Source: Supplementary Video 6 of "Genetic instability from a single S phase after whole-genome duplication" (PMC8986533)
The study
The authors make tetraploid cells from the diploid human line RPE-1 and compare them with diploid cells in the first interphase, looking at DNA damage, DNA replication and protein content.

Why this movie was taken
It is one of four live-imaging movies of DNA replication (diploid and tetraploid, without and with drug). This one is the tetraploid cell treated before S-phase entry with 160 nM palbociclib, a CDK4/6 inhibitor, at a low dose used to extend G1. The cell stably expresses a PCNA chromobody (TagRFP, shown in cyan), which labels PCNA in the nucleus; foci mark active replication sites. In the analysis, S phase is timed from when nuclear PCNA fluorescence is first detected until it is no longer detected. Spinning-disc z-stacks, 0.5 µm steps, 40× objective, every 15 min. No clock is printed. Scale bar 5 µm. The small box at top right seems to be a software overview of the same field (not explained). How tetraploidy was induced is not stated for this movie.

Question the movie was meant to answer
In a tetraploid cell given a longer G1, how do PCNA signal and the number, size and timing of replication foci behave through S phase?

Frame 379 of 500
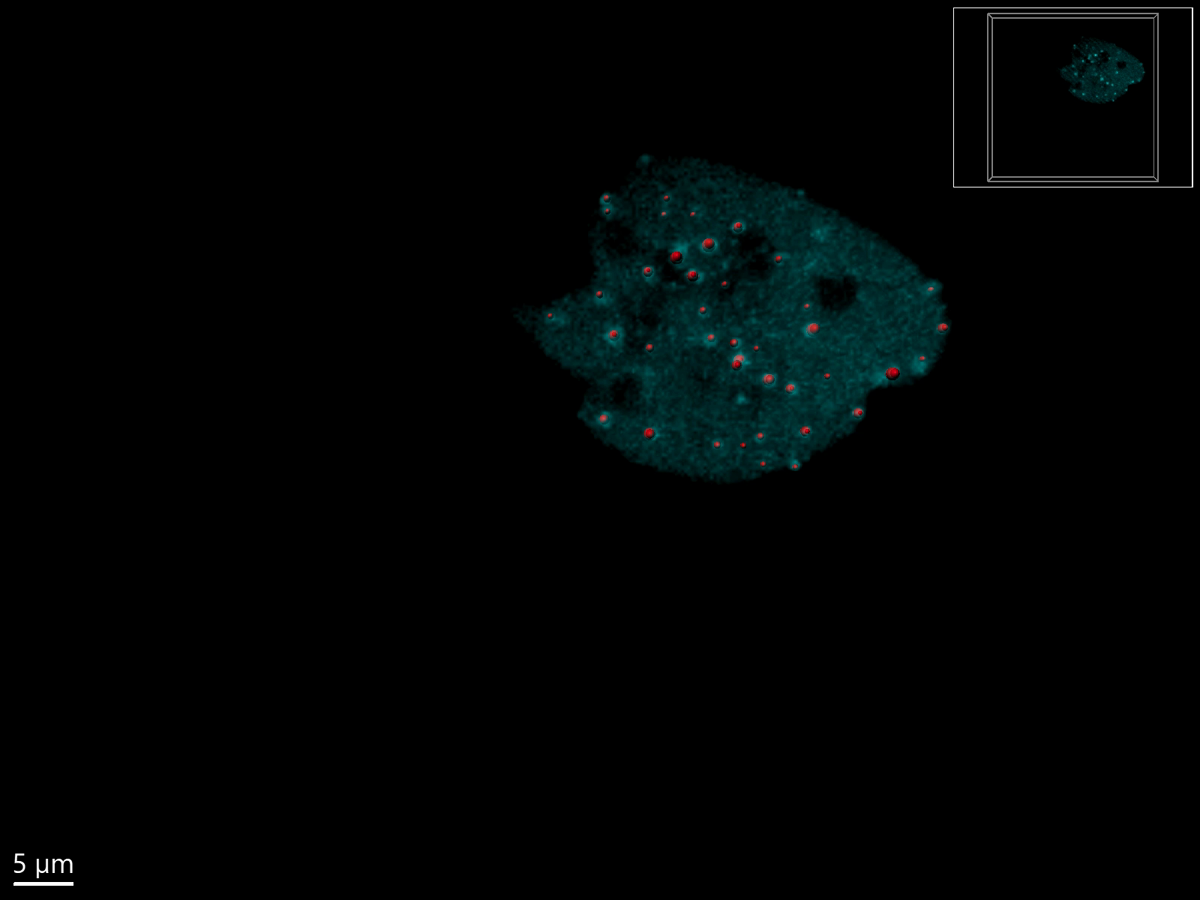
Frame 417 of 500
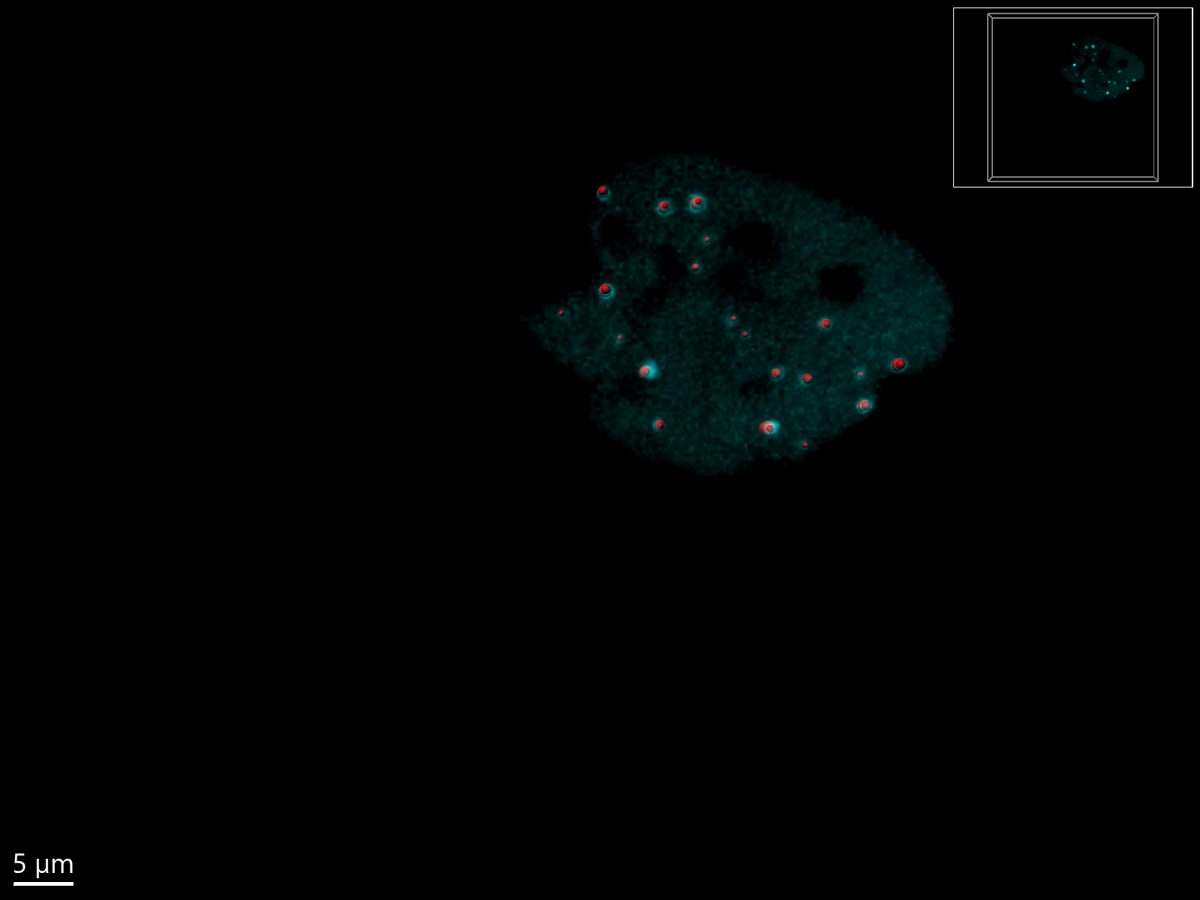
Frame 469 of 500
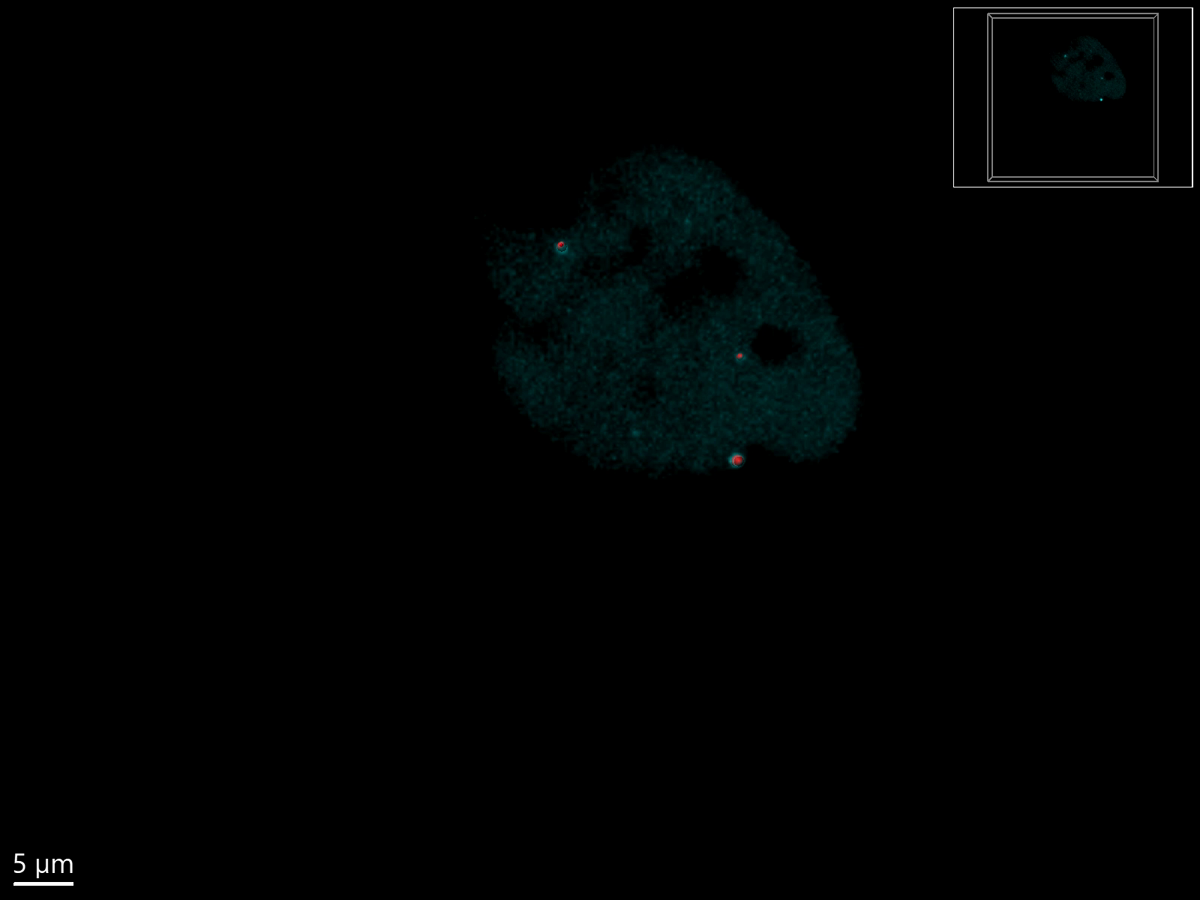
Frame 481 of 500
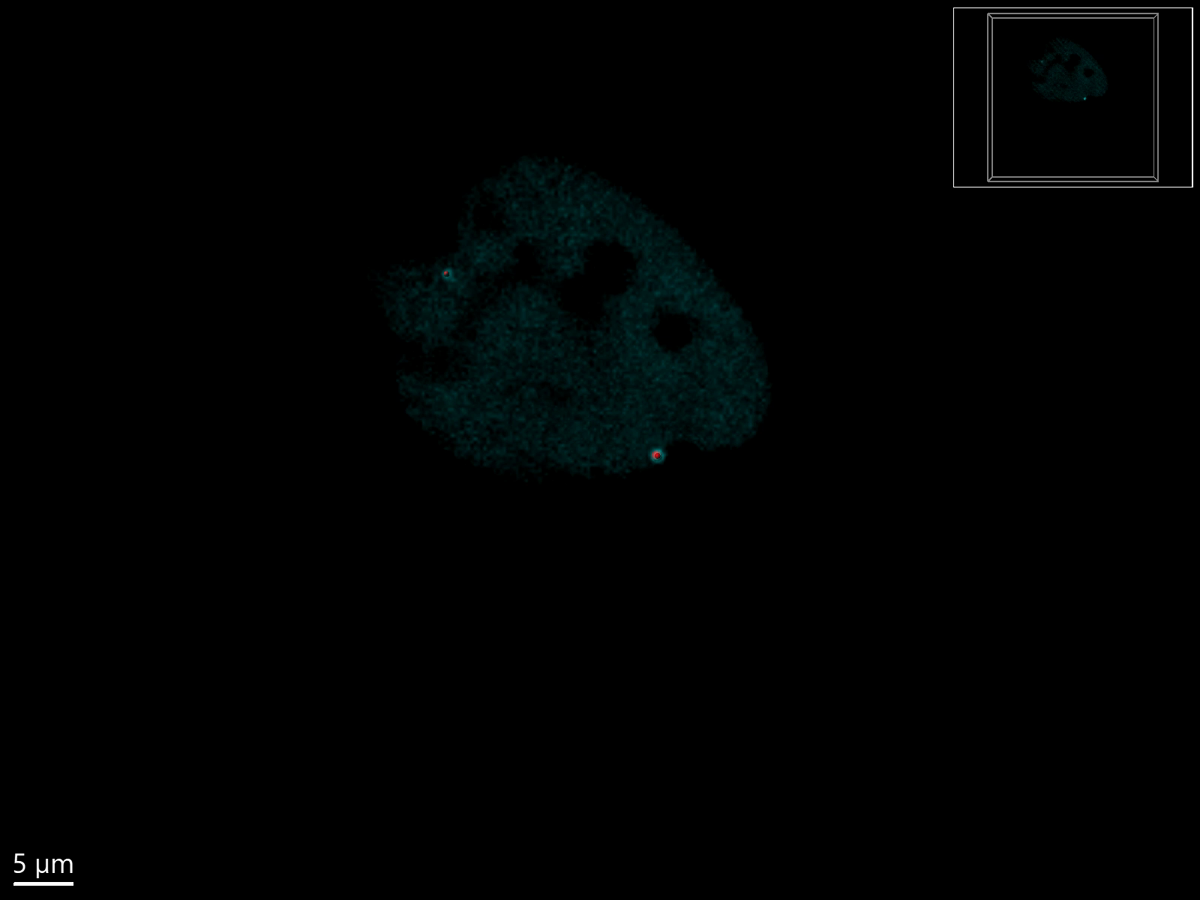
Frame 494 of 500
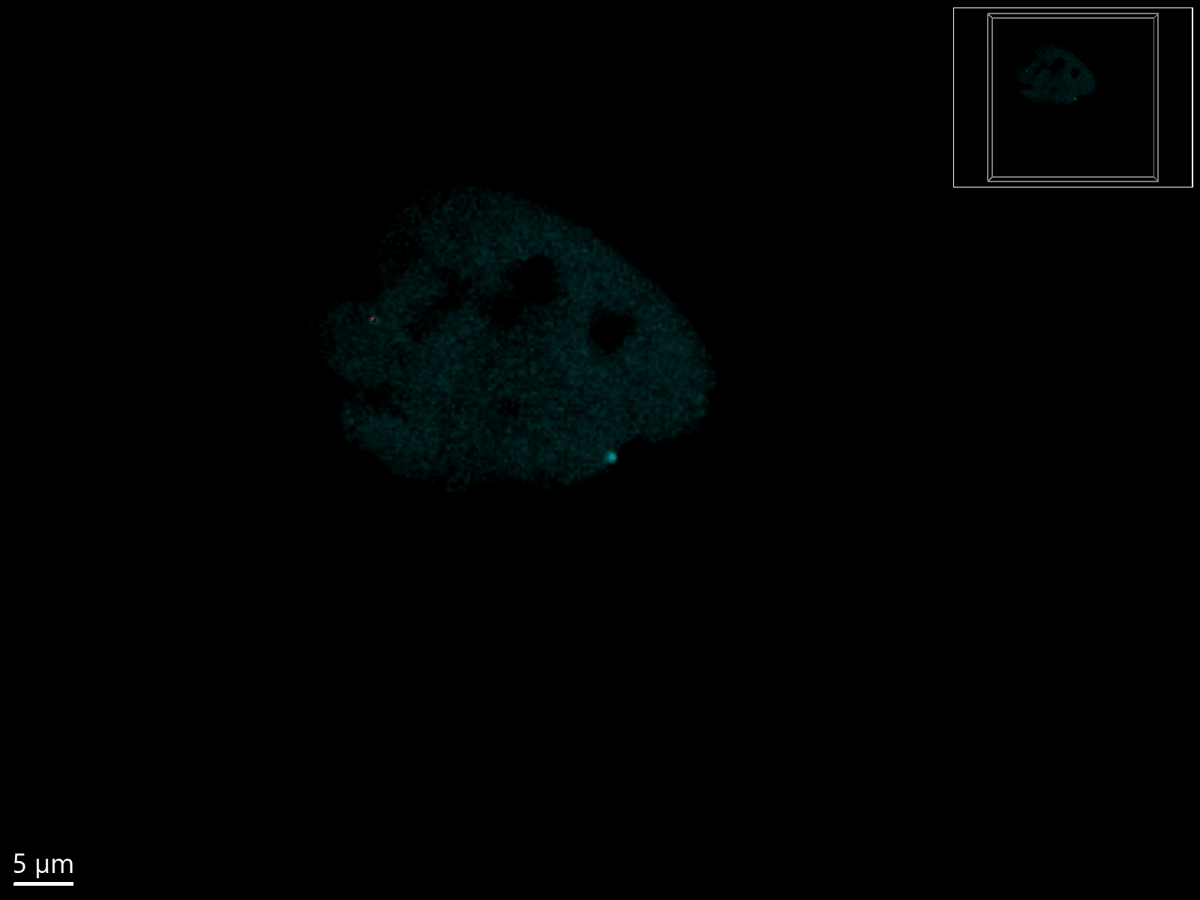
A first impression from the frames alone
Bulk replication collapses by about 15 h, then a small set of sites brightens and persists for more than 4 h. Seen: at 379 the remaining foci are small and dim in an even PCNA pool. At 395-417 fewer foci are present, but several are larger, rounder and brighter while the pool dims. They then disappear one by one until 500. A simple gain change would not brighten foci and dim the pool together. By the notes' timing, the dense replication pattern ends near the 14-15 h of the diploid movies, so much of this cell's extra S-phase time lies in the sparse tail. Established: PCNA marks late forks and also repair synthesis. Inference: the tail may be a distinct terminal programme, such as origin-poor or under-replicated regions, or post-replicative gap filling, rather than the fading end of the bulk pattern. A longer G1 could help bulk replication without rescuing these sites. One cell only, and the diploid movies also end with a few foci.

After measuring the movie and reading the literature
Last replication sites brighten singly before fading
After most DNA copying ends in this doubled-genome cell, about two dozen spots remain, and many brighten one after another before fading; on the authors' own figure clock this tail lasts about 3 hours, not more than 4.

What is missing comes first: there is one cell per condition, no marker of DNA synthesis or damage, and no raw stack. The cause of the tail is untested.

As this tetraploid cell ends S phase, PCNA leaves the dense late clusters, spreads through the nucleus, and leaves a few foci. Red-marked sites fall from 264 to 39 over eight time points, then slowly to one. Red spheres hide the foci, so I measured the unmarked inset. Between tp60 and tp62 median focus signal rose 1.7-fold while pool and total nuclear signal fell. In a stricter, tail-only test 12 of 21 sites rose at least 1.5-fold and 4 of 21 at least 2-fold, at different times. One site dimmed in the same step in which another brightened, so display scaling is an unlikely cause. Most sites trace back to the collapsing pattern.

The tail itself is ordinary: it appears in 4 of 4 PCNA movies, including the untreated diploid. The brightening is less general than I first wrote. It was seen in 0 of 9 sites in the untreated diploid and 2 of 9 (0 of 6 at a higher cut) in the untreated tetraploid. It was seen in 3 of 6 in the palbociclib-treated diploid, but there the nucleus also gained signal and area at that step. The tail is also longer here: about 12 time points from 15 sites to two, against 4-7 elsewhere, with thresholds scaled to each movie.

The clock matters. The legend says 15 minutes, but the paper's stills of this cell and of the Video 5 diploid match, by eye, about 10 minutes per time point. Collapse is then near 9.5-9.8 hours and the tail about 3.2 hours.

I favour the last late-replicating domains finishing at their own pace (about 68%). Published work describes S phase ending with the last focus, but with focus intensity generally falling, and RPE-1 foci brightest at the end of S. A distinct slow phase is not excluded (about 17%). The paper plots counts, and several single-cell curves for this condition end in a low tail; per-focus brightness is not shown in what I opened. Its single threshold per movie, set on the brightest frame, could miss dim late foci. Measuring tail length and focus intensity in the authors' raw stacks, with EdU and FANCD2 staining, would decide.

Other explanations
1. A distinct late phase of slow or delayed sites (origin-poor or under-replicated) not rescued by, or linked to, G1 extension or the drug. About 17%. For: longer tail in 1 of 1 such cell; brightening seen only in the two palbociclib movies (12 of 21 and 3 of 6 sites, versus 2 of 18 untreated). Against: two cells versus two; Video 5 is confounded, because total nuclear signal and nuclear area also jump (158k to 181k; 3292 to 3623 px) at the step where foci brighten; the tail itself exists in untreated cells; sites are mostly survivors.
2. Repair or gap-filling in G2. About 7%. For: PCNA is not replication-specific. Against: continuity with late-S foci; paper reports fewer gamma-H2AX, FANCD2 and 53BP1 foci after G1 extension. Not testable here.
3. Display, focus or rendering artefact. About 4% for this movie. Against: opposite changes of neighbouring sites in one step, pool and foci moving oppositely, no saturation tp59-68. The pool fall could still be bleaching: flat in Videos 3 and 4, falling in Video 5.
4. Foci merging or moving into one pixel patch. About 4%. Not testable without z-stacks.

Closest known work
Nearest: PMC3447815 (passages opened). Same: PCNA chromobody, Imaris spot counts and volumes, S phase ending when the last focus resolves, late S averaging 244 min. Differs: HeLa, no tetraploids or CDK4/6 inhibitor, and focus intensity generally decreased. Left as new: sites that gain signal singly in the sparse tail of one tetraploid RPE-1 cell.
PMC5464964 (passages opened): endogenous mRuby-PCNA in RPE-1; foci larger and brighter to a maximum at the end of S. Differs: nucleus-wide measure; does not follow single foci after the pool returns.
PMC9226383 (passages opened): synthesis persists through G2 under mild aphidicolin; 30% of weakly H3pS10-positive untreated cells show very late EdU uptake. Differs: EdU, no tetraploids.
PMC10442229 (abstract only): inactive X replicates rapidly and uniformly in late S; weak match, sites here are scattered.
PMC8986533: source, opened.

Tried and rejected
Came out against my first reading: with a tail-only, smoothed test, Video 3 shows 0 of 9 rising sites and Video 4 shows 2 of 9 (0 of 6 stricter), so 'brightening is general' is withdrawn. The earlier '6 of 11 at least 2-fold' for Video 5 is withdrawn: several peaks lay before the tail, one time point was a duplicate, and the rise coincides with a jump in nuclear signal and area; now 3 of 6 at 1.5-fold and 2 of 6 at 2-fold, one of those peaking at tp52, the start of the tail.
Rejected: inset count in a check (frame lines gave about 150 false peaks); local-maximum counts in Video 4's tail (pool speckle); global display rescaling. The 15 min clock is disputed, not disproved: the still matching is by eye.
Could not be run: raw z-stacks, EdU, damage markers, more cells. Videos 1 and 2 not opened (other markers).

